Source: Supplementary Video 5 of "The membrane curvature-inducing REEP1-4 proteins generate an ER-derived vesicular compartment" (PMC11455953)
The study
The authors use human cell lines, fluorescent fusions and mutants to ask where the REEP1-4 membrane proteins, which can induce membrane curvature, reside in the cell, and how atlastin (ATL), a GTPase that fuses endoplasmic reticulum (ER) membranes, affects this.

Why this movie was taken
It adds live imaging to experiments in which REEP1 is stably co-expressed with ATL1 K80A, a fusion-defective mutant that cannot undergo GTP hydrolysis. Live U2OS cells express REEP1-mEmerald, mCherry-ATL1 K80A and the general ER membrane marker iRFP-Sec61β. Top row, left to right: REEP1 (green), ATL1 K80A (magenta), Sec61β (called blue in the legend, cyan in the frames). Bottom row: left, REEP1 with Sec61β; middle, ATL1 K80A with Sec61β; right, blank apart from a text card in the first frame. All panels show the same field. Confocal microscopy, 37 °C, no-delay capture; frame interval, total duration and scale are not given. 41 frames.

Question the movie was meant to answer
How are REEP1 and ATL1 K80A distributed relative to the ER marker, how does each signal behave over time, and what does the ER look like in these cells?

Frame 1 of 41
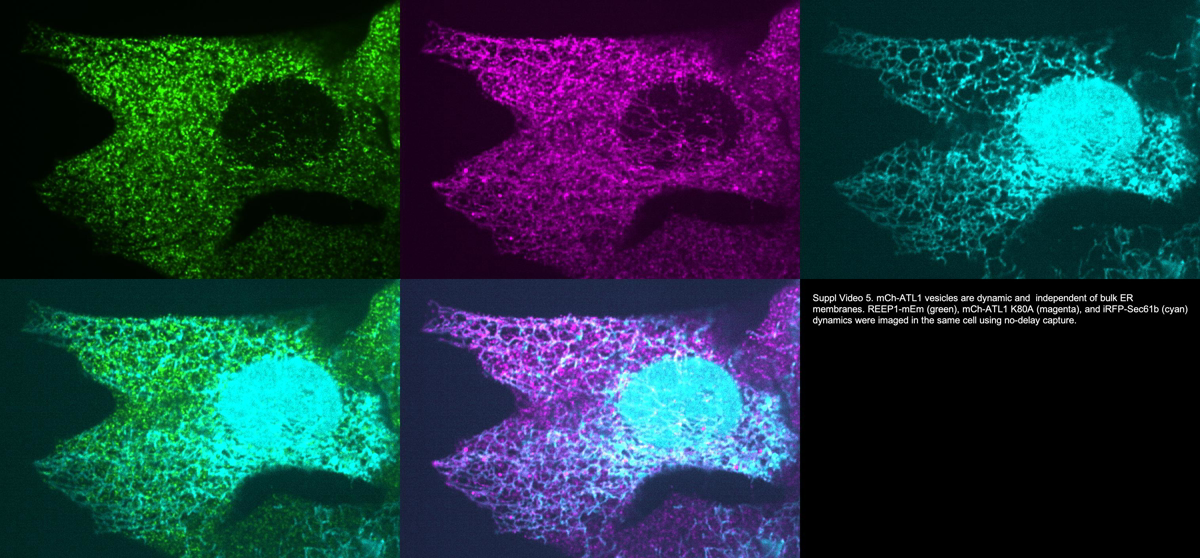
The endoplasmic reticulum (ER) of this U2OS cell is one continuous membrane, running from the nuclear envelope into peripheral tubules that meet at three-way junctions. Atlastins normally tether apposing tubules and use GTP hydrolysis to fuse them, building those junctions. K80A cannot complete that cycle; in other U2OS cells stably expressing it, most of the ER broke into small, fast-moving vesicles, often with long, unbranched tubules [PMC5021524]. REEP1–4 carry hairpins that can bend membrane. So the question is whether REEP1 sits in tubules or in separate carriers, whether ATL1 K80A joins it, and whether any vesicles are simply fragments of a broken ER.

Here Sec61β still outlines a polygonal network with many junctions in both lobes of the cell, so the mutant has not abolished branching; endogenous atlastins probably still supply some fusion. REEP1 instead forms dense puncta throughout the cytoplasm, with little continuous tubule signal; over the nucleus it is much sparser, as scattered dots and short segments. ATL1 K80A shows both patterns, abundant puncta plus fine strands along the ER, clearest at the cell edges and across the nucleus. The neighbouring cell below has many puncta of both proteins but only sparse Sec61β tubules, which argues that the puncta do not simply follow Sec61β abundance. The title card calls the ATL1 structures independent vesicles, but one frame cannot separate free vesicles from ER-attached domains. Saturated Sec61β around the nucleus makes the periphery the place to judge.

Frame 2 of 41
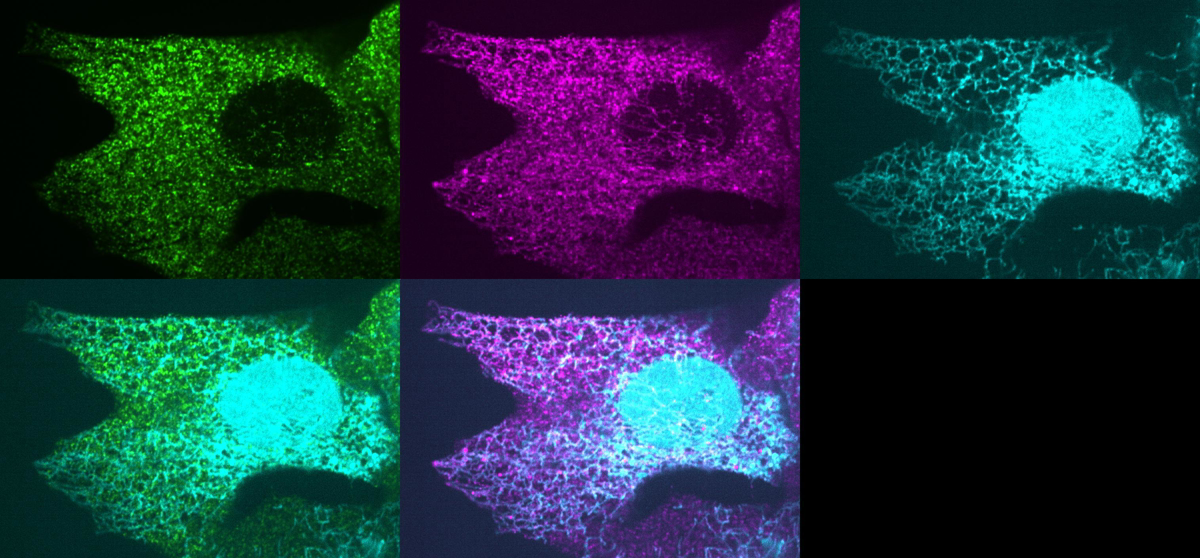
The ER keeps its overall architecture across this interval while the REEP1 puncta have already moved on. Along the edge of the lower lobe, Sec61β outlines the same polygons and three-way junctions, with only slight shifts in some tubules and fine end branches. These junctions therefore last longer than one frame step in the presence of ATL1 K80A, but persistence does not show that new ones are being made. They could be sustained by endogenous atlastin, or simply be older junctions that are slow to come apart.

Individual puncta are too crowded to match one by one, but the patterns as a whole can be compared. In the upper lobe the fine Sec61β pattern is almost unchanged after one step (correlation 0.94), the REEP1 pattern is mostly replaced (0.37), and ATL1 K80A lies between (0.57). That ranking fits mobile REEP1 puncta and a mutant split between mobile puncta and strands on the slower ER. The step is too long, and two frames too few, to say whether the two proteins travel together.

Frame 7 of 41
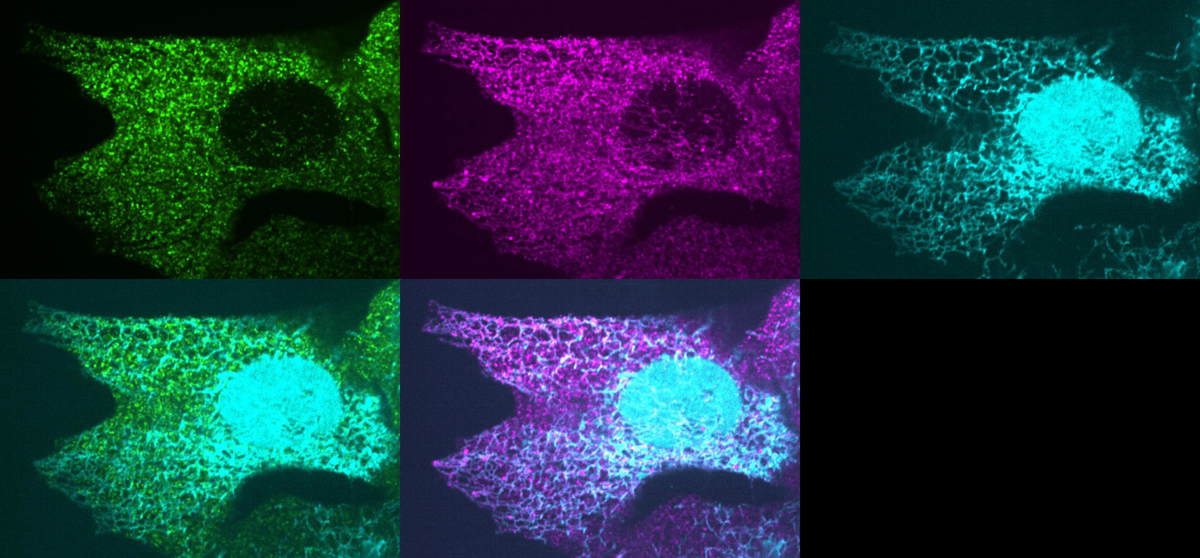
The ER scaffold holds while the puncta around it rearrange, so the two behave as different pools. Across these five steps, Sec61β keeps most of the large polygons of the upper lobe recognisable, with only local bending and shifts of tubules. The REEP1 puncta keep their overall density, but their fine pattern differs from one frame to the next, and few can be followed with confidence. That fits small, mobile carriers jostling in the cytosol, though domains sliding along tubules or moving through the focal plane could look similar.

Position adds support: in the upper lobe, many REEP1 and ATL1 K80A puncta lie inside the ER polygons, away from any resolved Sec61β tubule. They are probably separate from the ER there, or joined to it only by membrane too thin or too poor in Sec61β to detect. ATL1 K80A also persists as strands over the nucleus, so its ER pool remains. Although no panel overlays REEP1 and the mutant, the panels show the same field, and the two fine patterns match within a frame (correlation about 0.33 in the upper lobe), whereas REEP1 and Sec61β do not (about −0.06). Many puncta therefore probably carry both proteins, while each also appears alone.

Over the nucleus, several short REEP1 segments stay in nearly the same place on the mutant's strands. A minor REEP1 pool thus appears to be held there, probably on ER membrane.

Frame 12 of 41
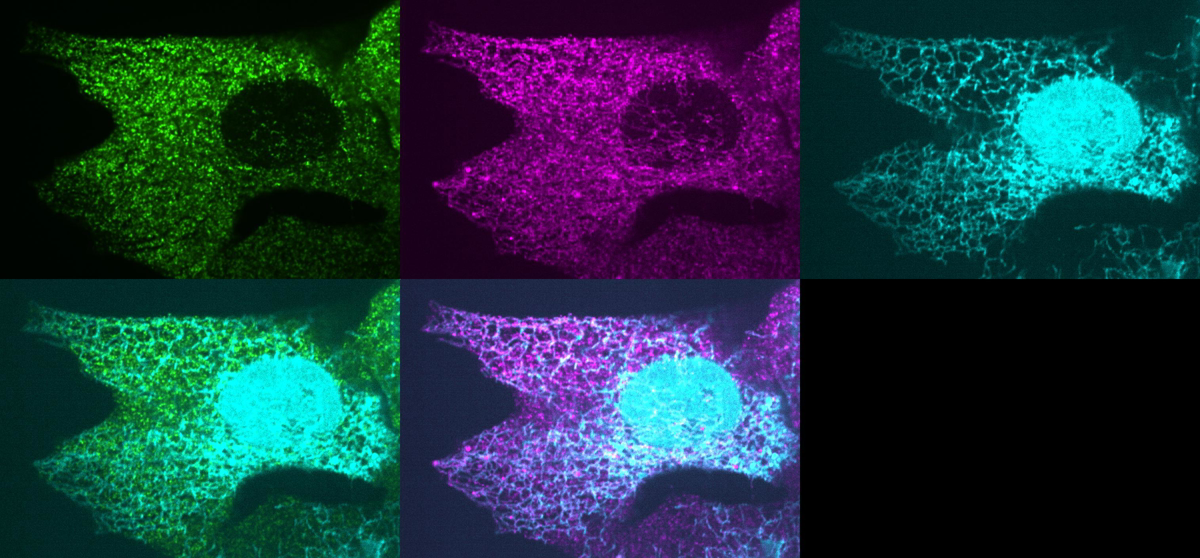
The system is in a steady state: REEP1 and ATL1 K80A puncta keep reshuffling without any net gathering, while the ER around them is only gently remodelled. REEP1 puncta stay small and densest in the upper lobe, and their fine pattern changes at every step with no shared direction. Local, undirected jostling fits this better than a wave of transport toward the nucleus or the edge. The puncta do not visibly merge into larger bodies, so any tethering or fusion between them is rare or balanced by separation.

Sec61β still outlines the main polygons of the upper lobe, so the ER does not break up into puncta here. Over the nucleus, ATL1 K80A keeps the same strands with only local shifts, and short REEP1 segments remain on some of them; this slow pool contrasts with the fast puncta of the open cytoplasm. If the channels were captured in sequence, fast puncta could look falsely separated from the ER, which weakens the positional argument somewhat.

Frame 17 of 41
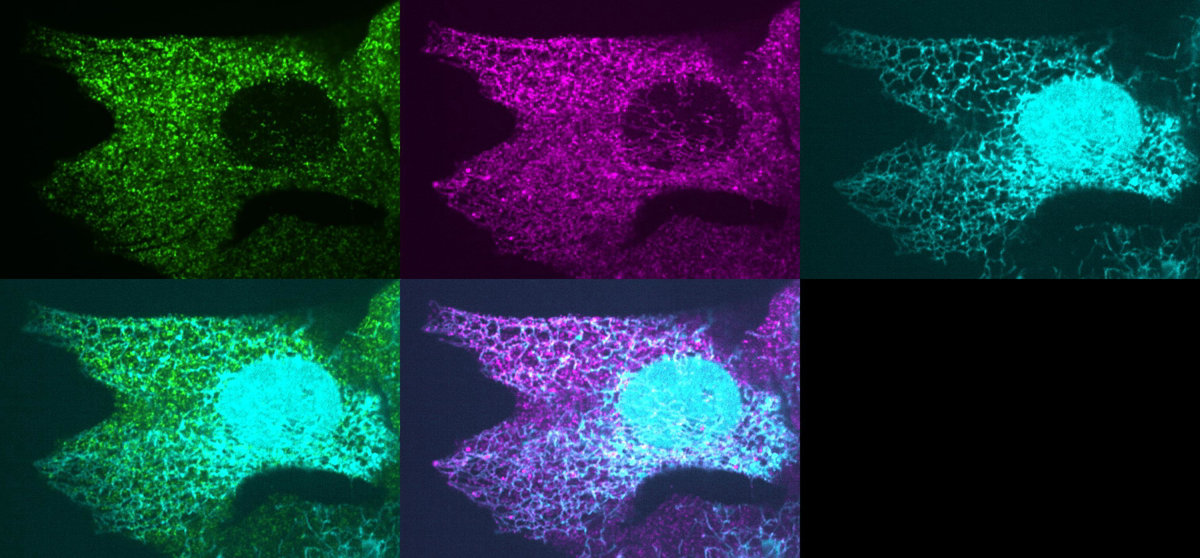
The steady state continues: most REEP1 puncta keep jostling locally, but not all REEP1 is equally mobile. A short row of REEP1 signal along the lower margin of the nucleus stays recognisable at every step, while the puncta in the open cytoplasm form a new pattern each time. Over the nucleus, short REEP1 segments also hold their places, on strands marked by ATL1 K80A. The row may be puncta confined in crowded perinuclear membrane or a small REEP1 pool held on the ER; saturated Sec61β nearby prevents a decision. The segments on the mutant's strands favour an ER-bound pool there. So "free and mobile" describes most REEP1, not all of it.

ATL1 K80A retains its strands over the nucleus with little change, as expected for protein residing in slowly moving ER tubules. Sec61β tubules bend and shift, yet the main polygons of the upper lobe persist, with REEP1 and ATL1 K80A puncta still in their interiors. Neither protein shows net transfer between puncta and network.

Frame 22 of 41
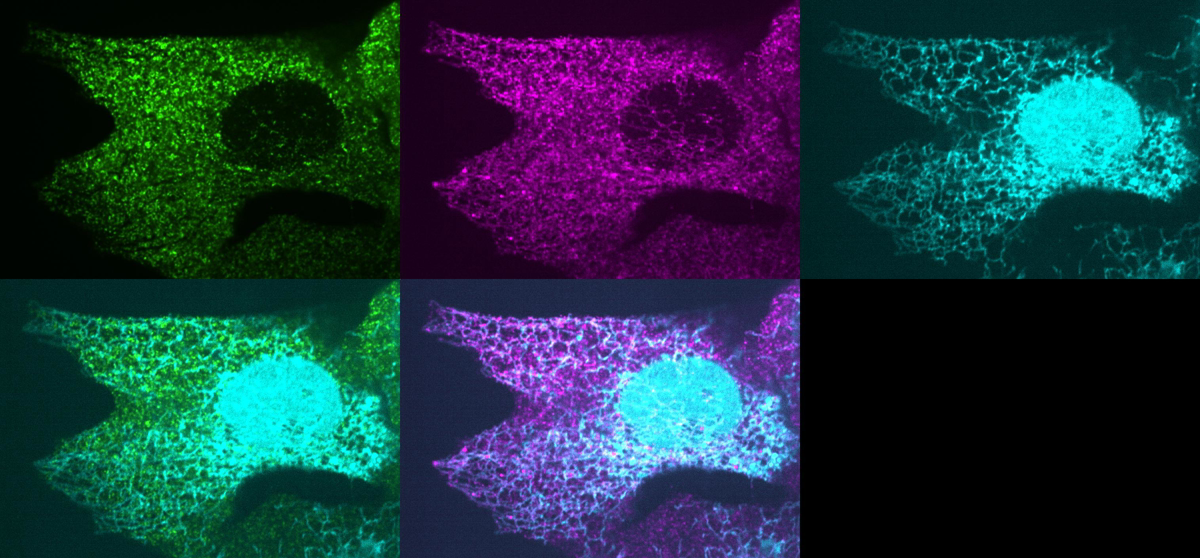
The steady state holds, and the cell's interior now helps explain where REEP1 can go. REEP1 puncta reshuffle at every step with no shared direction, yet narrow, gently curved lanes near the edge of the lower lobe stay poor in them throughout. Similar worm-shaped gaps occur elsewhere in the cell, and ATL1 K80A is reduced in them too, though less, while Sec61β is not. Something elongated probably occupies this space, and ER tubules run over or alongside it. Mitochondria fit the curved shapes; stress fibres are possible for the straighter lanes, and neither is labelled. Such exclusion suits small carriers filling the accessible cytoplasm.

The REEP1 row along the lower nuclear margin persists as a feature while its individual bright spots vary, so it looks like a favoured or confined site. ATL1 K80A still forms strands over the nucleus, where REEP1 occupies short fixed segments on some of them amid scattered dots, so the mutant's ER pool remains the more extensive one. At the edge of the upper lobe, one arched tubule swings away from the side tubule it met at the start, reshaping the border of a polygon; the main polygons survive.

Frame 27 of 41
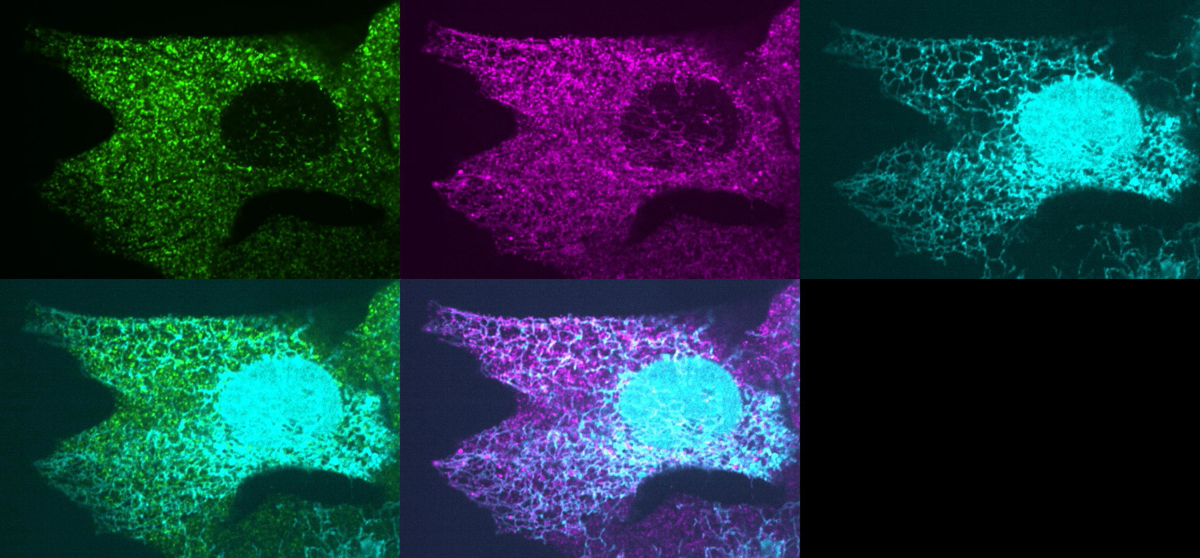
The ER is still remodelling its connections while the two protein pools stay in balance. At the edge of the upper lobe, one arched tubule bordering a large polygon is replaced, around frames 24–25, by two diverging tubules: one reaches the cell-edge side of the polygon and a thin, straight one crosses its interior, and both remain to frame 27. A new three-way connection is a likely reading, which would mean some fusion persists despite ATL1 K80A, probably through endogenous atlastin. A junction sliding along a tubule, or a tubule entering focus, could look the same.

The REEP1 row along the lower nuclear margin remains a clear string of spots, with individual spots changing in brightness, so this site stays occupied while the surrounding puncta reshuffle. The puncta-poor lanes in the lower lobe persist, supporting a lasting structure that excludes the puncta. Over the nucleus, ATL1 K80A keeps tracing fine strands and REEP1 stays as short segments on some of them without spreading along the rest. The mutant thus holds a broad ER pool and REEP1 only a patchy one. The larger upper-lobe polygons survive, with puncta of both proteins still in their interiors.

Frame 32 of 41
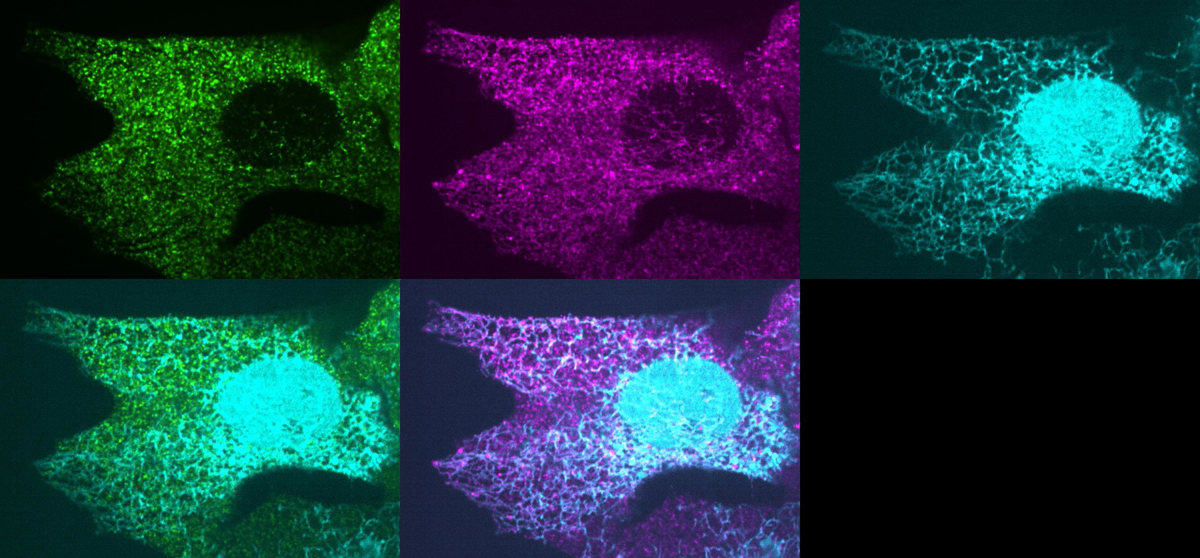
The steady state continues, with REEP1 divided between a large mobile population and a few lasting sites. The row along the lower nuclear margin stays visible at every step as two or three bright spots, changing in detail but not dispersing. Puncta may be confined in a narrow space beside the nucleus, or a small REEP1 pool may be bound to ER there; individual spots cannot be followed well enough to choose.

Elsewhere, REEP1 puncta reshuffle at every step without clustering or shared direction, and the puncta-poor lanes of the lower lobe persist. ATL1 K80A keeps its strands over the nucleus alongside abundant cytoplasmic puncta, and short REEP1 segments remain on those strands. The thin tubule crossing the upper-lobe polygon lasts the whole interval, so it is no single-frame flicker and its connections are reasonably stable. Other Sec61β tubules bend, but the large polygons remain, so neither the network nor the split of the mutant between ER and puncta visibly shifts.

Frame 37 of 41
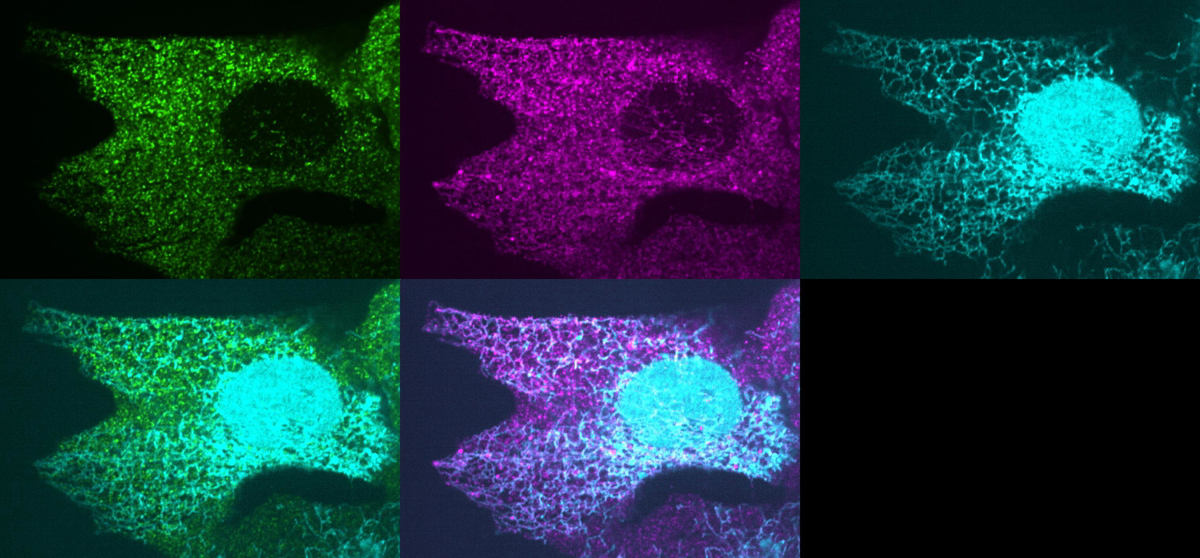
The steady state persists, and so does the uneven spread of REEP1: its puncta reshuffle at every step, yet the upper lobe stays richer in bright puncta than the lower one, with about twice the mean signal. Local jostling therefore produces no visible net flow between the lobes. The difference may reflect cell thickness or how much cytoplasm lies in the focal plane, rather than active retention, and the movie cannot separate these.

In the neighbouring cell below, REEP1 and ATL1 K80A puncta also remain dispersed while Sec61β shows only sparse tubules. The two proteins part company there: the mutant also traces those tubules as lasting strands, whereas REEP1 fills the cytoplasm without outlining them. This argues against the REEP1 puncta simply being dots along the Sec61β network, although weak Sec61β expression or a different focal plane could hide some ER.

Spots keep occupying the lower nuclear margin, ATL1 K80A still forms strands over the nucleus, and Sec61β tubules flex without losing the main upper-lobe polygons. Neither protein visibly shifts between puncta and network.

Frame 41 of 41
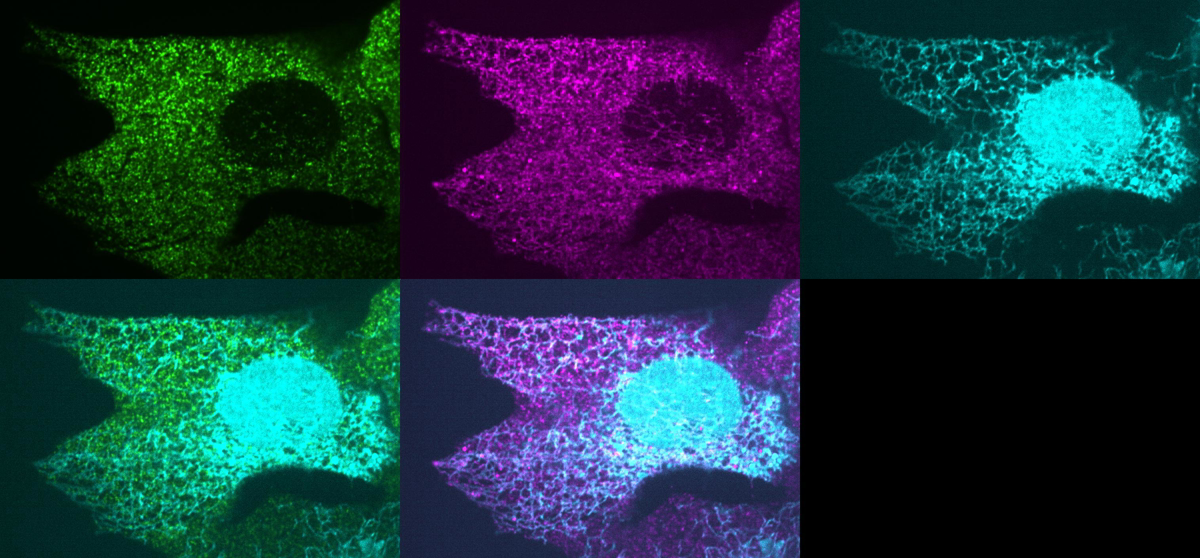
The system ends the movie in the same steady state, with a mostly stable ER and crowded REEP1 puncta that reshuffle in the open cytoplasm. Over the nucleus, a few short REEP1 segments hold nearly the same place, as they have since the start, and they lie on strands of ATL1 K80A, often where strands meet. They are probably a small REEP1 pool on ER tubules, though saturated Sec61β cannot confirm it and puncta slowed in the thin space beside the nucleus remain possible.

ATL1 K80A keeps both its puncta and its strands over the nucleus, and Sec61β retains the main upper-lobe polygons. Overall, REEP1 is mainly punctate, while the mutant divides between puncta and ER without visible net exchange. Puncta inside ER polygons and their faster rearrangement support largely separate vesicles, but thin attachments remain possible. Throughout the cytoplasm the two proteins' patterns match best within the same frame and lose much of that match one frame later, as expected if many moving vesicles carry both. REEP1 shows no such match to Sec61β. Some structures carry only one of the two proteins, so sharing is partial.

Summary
The ER is a continuous membrane whose tubules meet at junctions that atlastins normally build by GTP-driven fusion. REEP1, which can bend membrane, lies mainly outside this visible network, in small puncta. ATL1 K80A, which cannot complete fusion, divides between similar puncta, many probably shared with REEP1, and the ER.

No frame interval is given, so times are frame numbers. At frame 1 the pattern is already established: Sec61β outlines a branched network, REEP1 is punctate, and ATL1 K80A forms both puncta and strands. From frames 1 to 41 Sec61β tubules bend and shift, but the main upper-lobe polygons survive. Around frames 24–25 one tubule at the edge of the upper lobe is replaced by two, and a thin one then crosses a polygon to at least frame 35, so connections still change. REEP1 puncta rearrange between successive frames without visible clustering or shared direction: in the upper lobe their pattern correlates only about 0.3 from one frame to the next, against 0.95 for Sec61β and 0.6 for the mutant. A REEP1 row along the lower nuclear margin and short segments over the nucleus last all movie. ATL1 K80A strands over the nucleus keep nearly the same layout throughout. REEP1 dims by about a tenth with steady puncta numbers, probably bleaching. The cell is in a steady state, with no visible net exchange between puncta and network.

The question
Largely answered. REEP1 is mainly punctate and ATL1 K80A is both punctate and ER-associated, while Sec61β marks a mostly stable, branched ER (frames 1, 7, 22, 32 and 41). Puncta of both proteins lie inside ER polygons and in the Sec61β-poor cytoplasm between the lobes, and the REEP1 puncta rearrange faster than the network. This supports vesicles largely independent of bulk ER, as the title card states for ATL1. Other U2OS cells with this mutant lost most of their ER to vesicles [PMC5021524]; here the Sec61β network stays intact.

No panel overlays REEP1 and ATL1, but all show the same field. Mutant signal is raised at REEP1 puncta in the same frame and much less one frame later, so many moving vesicles probably carry both. Bleed-through is an unlikely cause, because some REEP1 spots lack the mutant and some mutant structures lack REEP1. Thin attachments, focal drift and sequential capture remain alternatives. In Supplementary Video 1, without the mutant, REEP1 is also punctate and mostly moves independently of the ER, so the mutant is not needed to make REEP1 puncta. That cell differs in markers and sampling, so the mutant's effect on vesicle number or ER shape is not shown.

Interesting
1. Cytoplasm between the lobes, and the neighbouring cell below, contain many puncta but few Sec61β tubules. In the neighbour, ATL1 K80A also traces the tubules, while REEP1 fills the cytoplasm without outlining them. Vesicles may persist and spread without nearby ER. I am confident of the pattern, but less so of its meaning, because weak Sec61β expression or focus could hide ER. Test with a second ER marker and correlative electron microscopy.

2. Narrow, curved lanes, present from the first frames and clearest in the lower lobe, hold about half the REEP1 signal of their surroundings; ATL1 K80A is reduced less and Sec61β not at all. Elongated organelles such as mitochondria, or stress fibres, may exclude vesicles while ER runs alongside. I am confident of the lanes, but the cause is a guess. Label mitochondria and actin together and track the puncta.

3. REEP1 holds a row at the lower nuclear margin and short segments over the nucleus in all 41 frames, the latter on ATL1 K80A strands. A minor REEP1 pool probably remains on the ER, as with the few ER-associated puncta in Supplementary Video 1. Confidence is moderate for the segments and low for the row, because Sec61β is saturated nearby. Test with unsaturated super-resolution imaging, single-particle tracking and local photobleaching.

